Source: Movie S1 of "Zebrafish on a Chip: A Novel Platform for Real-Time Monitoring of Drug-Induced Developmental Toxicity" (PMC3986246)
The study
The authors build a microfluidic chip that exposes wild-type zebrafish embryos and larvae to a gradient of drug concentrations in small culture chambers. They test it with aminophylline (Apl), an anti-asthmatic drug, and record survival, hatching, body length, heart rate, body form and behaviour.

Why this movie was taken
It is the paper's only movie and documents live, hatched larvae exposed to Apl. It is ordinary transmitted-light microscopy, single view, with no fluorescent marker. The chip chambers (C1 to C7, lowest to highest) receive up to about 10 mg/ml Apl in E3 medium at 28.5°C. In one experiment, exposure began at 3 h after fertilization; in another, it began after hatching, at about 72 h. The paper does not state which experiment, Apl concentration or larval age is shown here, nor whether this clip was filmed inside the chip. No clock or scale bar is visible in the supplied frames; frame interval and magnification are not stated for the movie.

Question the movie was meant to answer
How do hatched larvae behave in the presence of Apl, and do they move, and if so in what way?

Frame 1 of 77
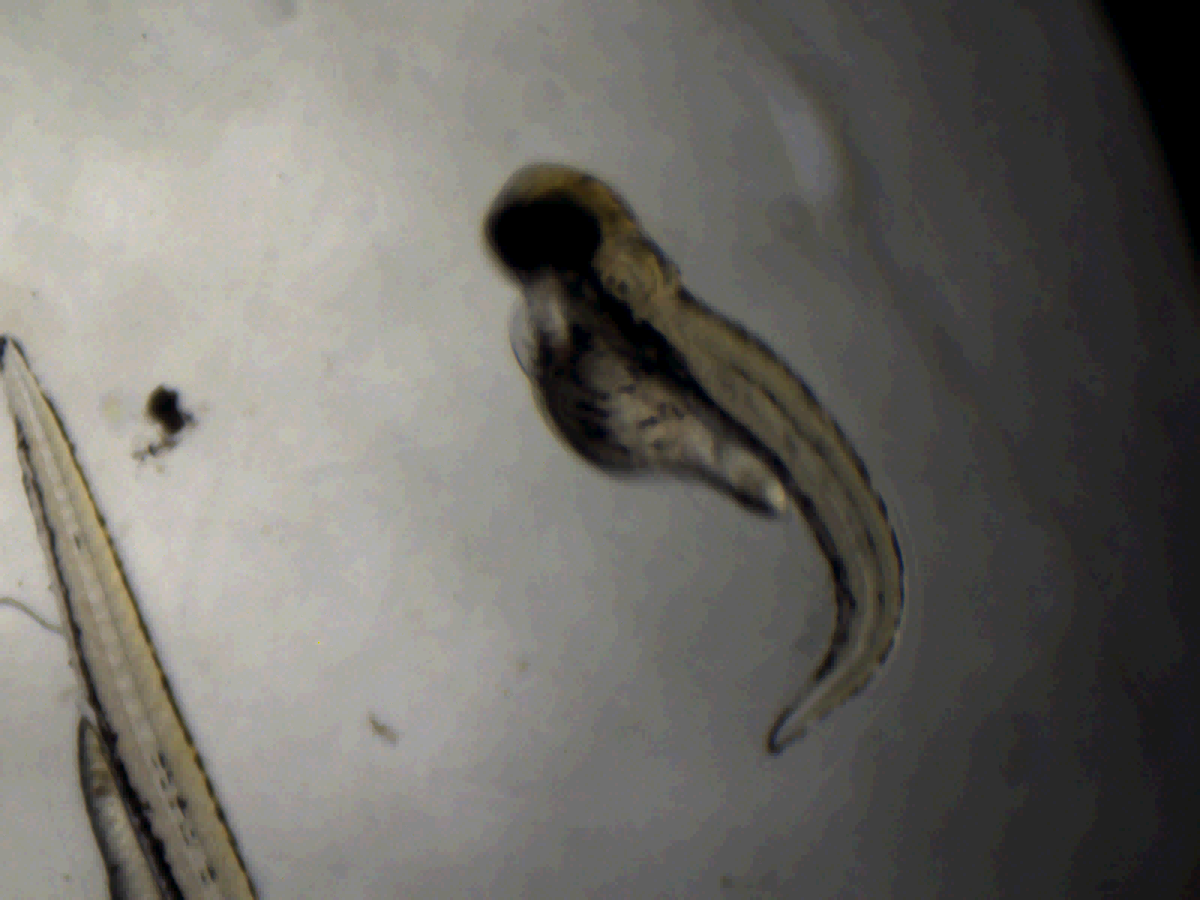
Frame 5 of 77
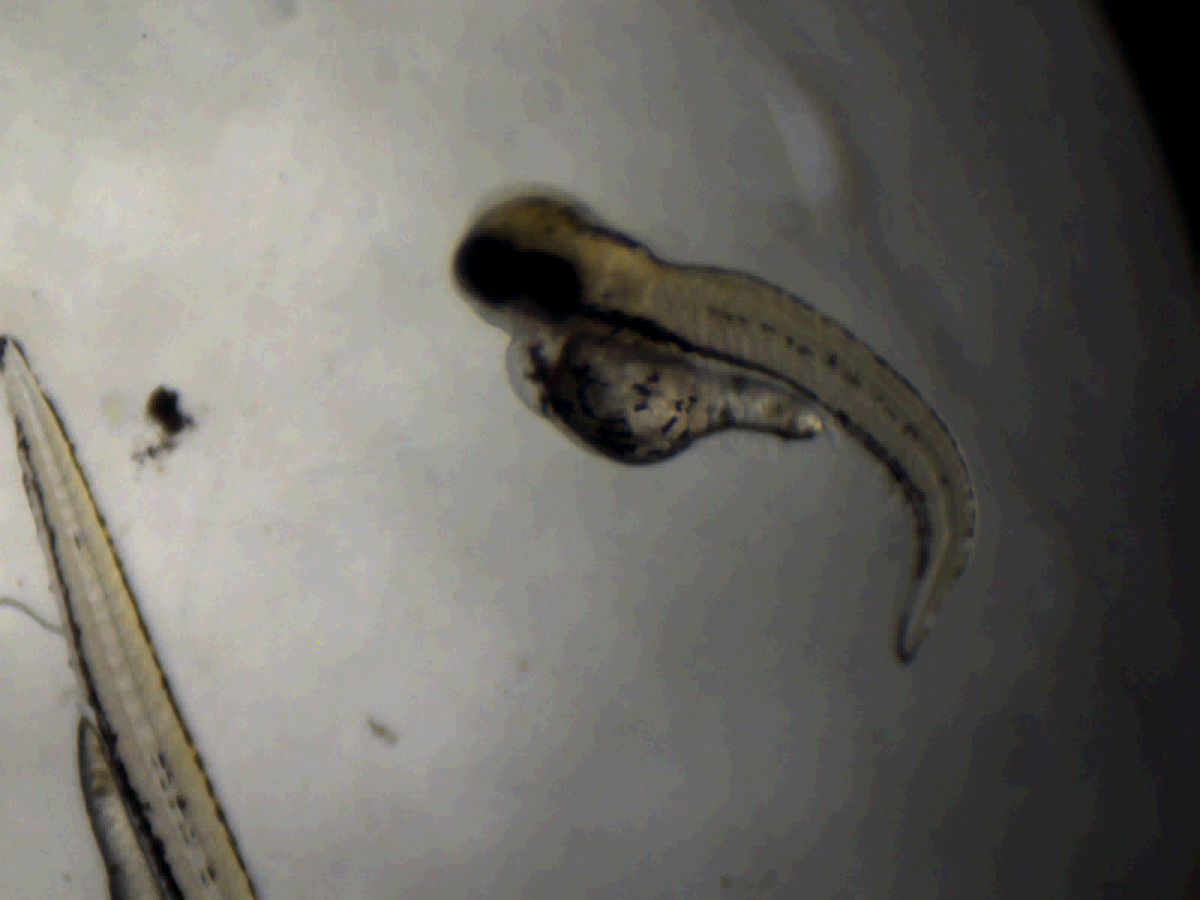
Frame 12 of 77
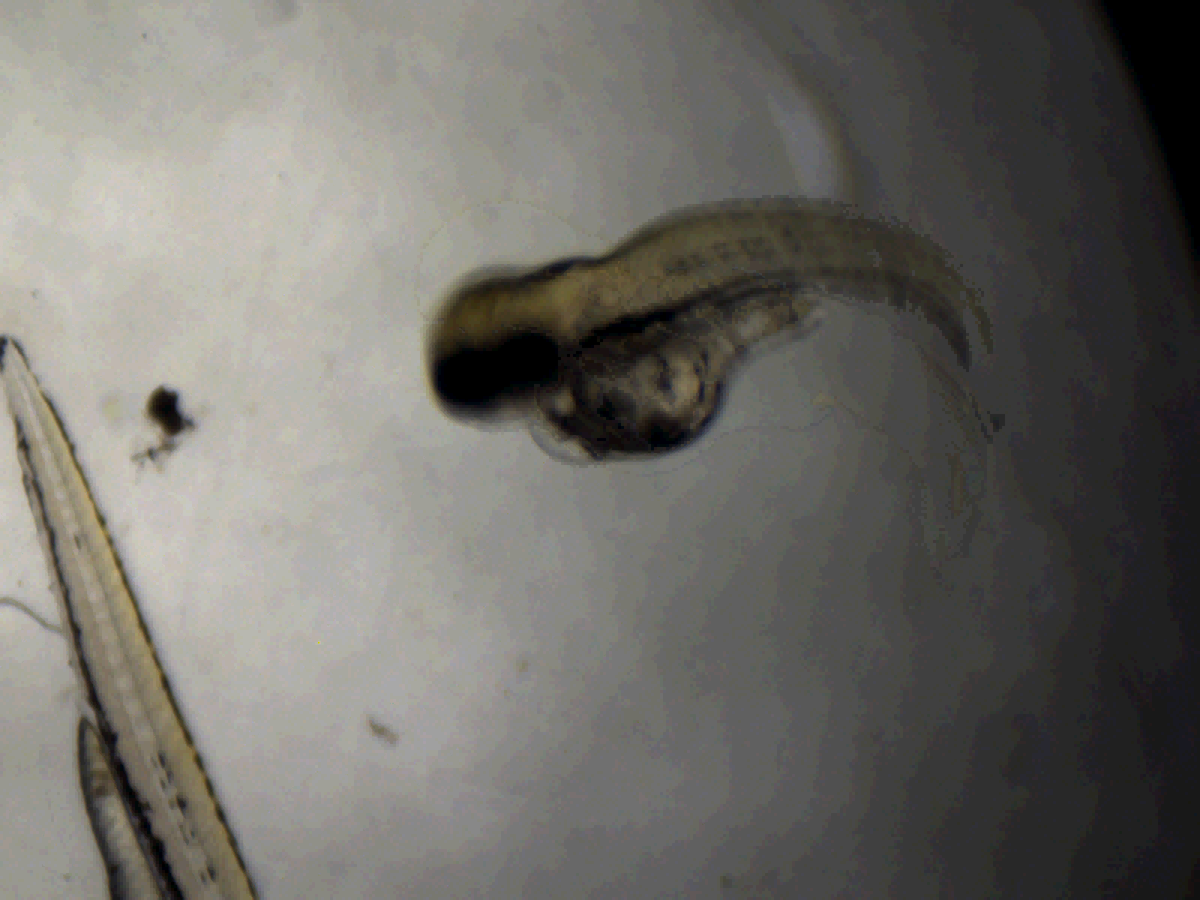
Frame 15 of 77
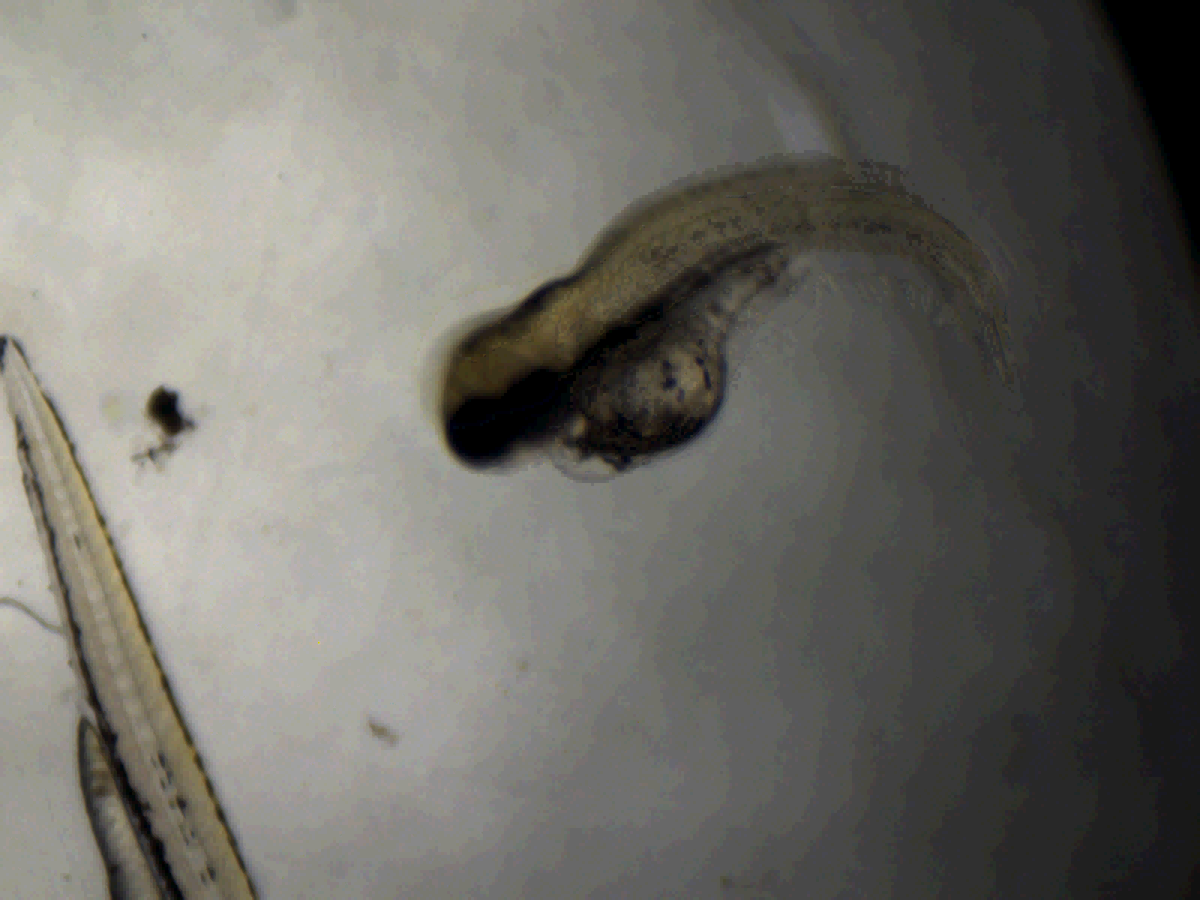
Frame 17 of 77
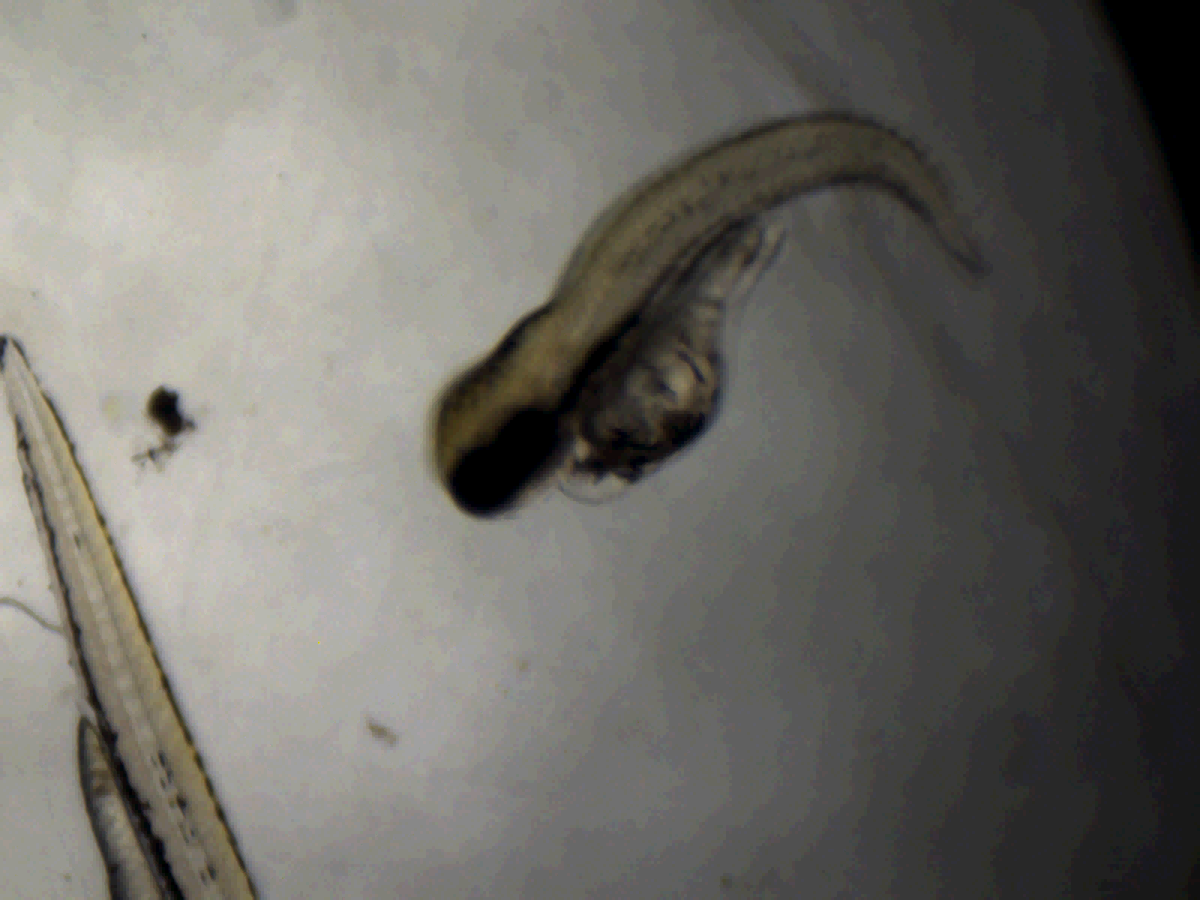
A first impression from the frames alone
The circling is nose-down pitch looping, in the direction a belly-bent tail should produce. Seen: the larva lies roughly on its side. Every clear turn takes the head toward the belly and the tail toward the back, adding up to about 440 degrees, with no clear turn the other way. In the body's own axes this is mainly pitch, whereas ordinary circling is yaw. Established: left and right trunk muscles mainly produce yaw. Inference: a simple left-right motor bias would tip this larva out of the viewing plane, so it explains the looping poorly. Left-right beats of a tail bent toward the belly would push along the bent tail, from tip toward base. Behind the body's centre, that force has a part directed toward the back, which lifts the tail and lowers the head. This predicts the observed direction. It weakens the comparison with neural yaw circling made in the summary and favours a mechanical cause, though dorsal-ventral muscle imbalance remains possible.

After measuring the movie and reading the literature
Belly-bent fish larva pivots one way, nose-down
One drug-exposed zebrafish larva lying on its side with its tail curled toward its belly pivots in place in short jerks, turning its head toward its belly every time; why it does so cannot be tested in this movie.

The cause proposed by the first reader, a bent tail steering left-right beats, cannot be tested in this movie. That would need resolved tail beats, a second view and larvae bent the other way. What can be checked is the movement itself, and it holds up.

One zebrafish larva exposed to aminophylline lies on its side, tail curled toward its belly, and swivels in place. Frame-to-frame registration gives 440 degrees of net rotation, with no backward step beyond 2 degrees. In 13 of 13 clear jerks, each 21-53 degrees and separated by still pauses, the head goes toward the belly. The pivot stays in a small area beside the yolk. The neighbouring larva and a background speck shift by no more than 0.1 pixel, so the turning is the larva's own. At rest the tail angle relative to the head varies by about 15 degrees in all, so the bend is effectively fixed.

Several measurements do not support the simple account. The larva is not always side-on: its two eyes separate and its projected length falls by about 13%, together implying up to 30 degrees out of plane. This weakens the reader's argument that a left-right bias would be betrayed by tipping. Yet the out-of-plane change occurs across only 5 of 14 episodes, so it is little evidence for left-right bending either. Extra belly-ward tail flexion, which would favour a belly-side muscle contraction, appears in 5 of 11 usable episodes, but 3 of those touch the image edge; of the 8 clean ones 2 show it and 1 shows the opposite.

The bent-tail idea does predict the right direction: a push along a belly-bent tail, behind the body's centre, turns the nose toward the belly. It is inference, and it was fitted to a direction already seen.

The paper captions the movie 'rhythmic tremble and rotation in high frequency' and treats it as convulsion. It shows a similarly bent larva as a malformation but never relates bend to rotation or gives a direction. The nearest published case is manganese-treated larvae that float on their sides, have curved spines and swim in circles, explained there by sensory and motor-burst defects. Circling linked to seizures is also known. What remains new is a measured turn direction in one animal.

Verdict: a real movement, half reported by the authors, probably with an ordinary cause. It is a caution that in this larva 'rotation' may partly reflect body shape, no more. Filming larvae with upward or sideways bends would settle it.

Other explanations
1. Asymmetric belly-back muscle action (tic or ventral flexion): about 30%. For: extra belly-ward tail angle of 9-34 deg in moving frames of 5 of 11 episodes with a usable interior frame. Against: 3 of those 5 touch the image edge (24-26, 27-29, 32-35), leaving 2 of 8 clean ones (14-20, 43-45); 72-75 reads 24 deg the other way; blur or passive drag could give the same reading.
2. Left-right motor bias or balance (vestibular) loss: about 15%. The reader's objection, that it would tip the larva out of plane, is weakened because the larva does reach about 30 deg out of plane. Against: 440 deg of turning is mainly in the pitch direction. Balance loss may explain lying on the side without setting the turn direction.
3. Water flow, stage or camera movement: <5%. Neighbour and speck shift <=0.1 px. The debris does move at 39-54, when the tail is beside it; the debris centroid there is contaminated by the tail.
4. Aliasing of a faster opposite turn: very unlikely; largest step 31 deg, with many 3-20 deg steps.

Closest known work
Nearest: PMC4213728 (opened by passages). Manganese-treated larvae float on their sides, have curved spines and swim in circles. Same: toxicant, side-lying, curved, circling. Differs: attributed to neuromast mechanotransduction failure and long motor bursts; no belly-ward turn direction in the passages seen. Left as new: only the measured one-way, head-to-belly pivot in one belly-bent larva.
PMC9514119 (opened by passages): seizure-linked circling in eaat2a mutants; no belly bend in passages seen.
PMC2717804 (opened, only abstract passages returned): visually driven looping.
PMC7240301 (opened by passages): sspo mutants with belly-ward curvature that may preclude proper swimming; no turn direction.
PMC5688754 (opened by passages): methylxanthines, including aminophylline, in embryos; no swimming analysis in passages seen.
PMC10849565 (not opened): active pitch control in normal larvae.

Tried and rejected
Reference-frame registration: misaligned frames, single steps discarded. First tail-angle and length measure: mask cut short in dim areas and eye mislocated; replaced by a brightness-normalised mask. Fixed tilt of the turning axis as cause of the eye change: set aside because eye outline differs at similar headings (about 70 px at frame 14, 109-110 at 76-77). Tail shape in moving frames as a test of active flexion: inconclusive, 2 of 8 clean episodes for, 1 against. Out-of-plane yaw as a sign of left-right bending: present in 5 of 14 episodes only. Debris as a flow tracer: contaminated by the nearby tail. Searches for belly-ward bend with pitch looping: no direct match, titles and abstracts only.

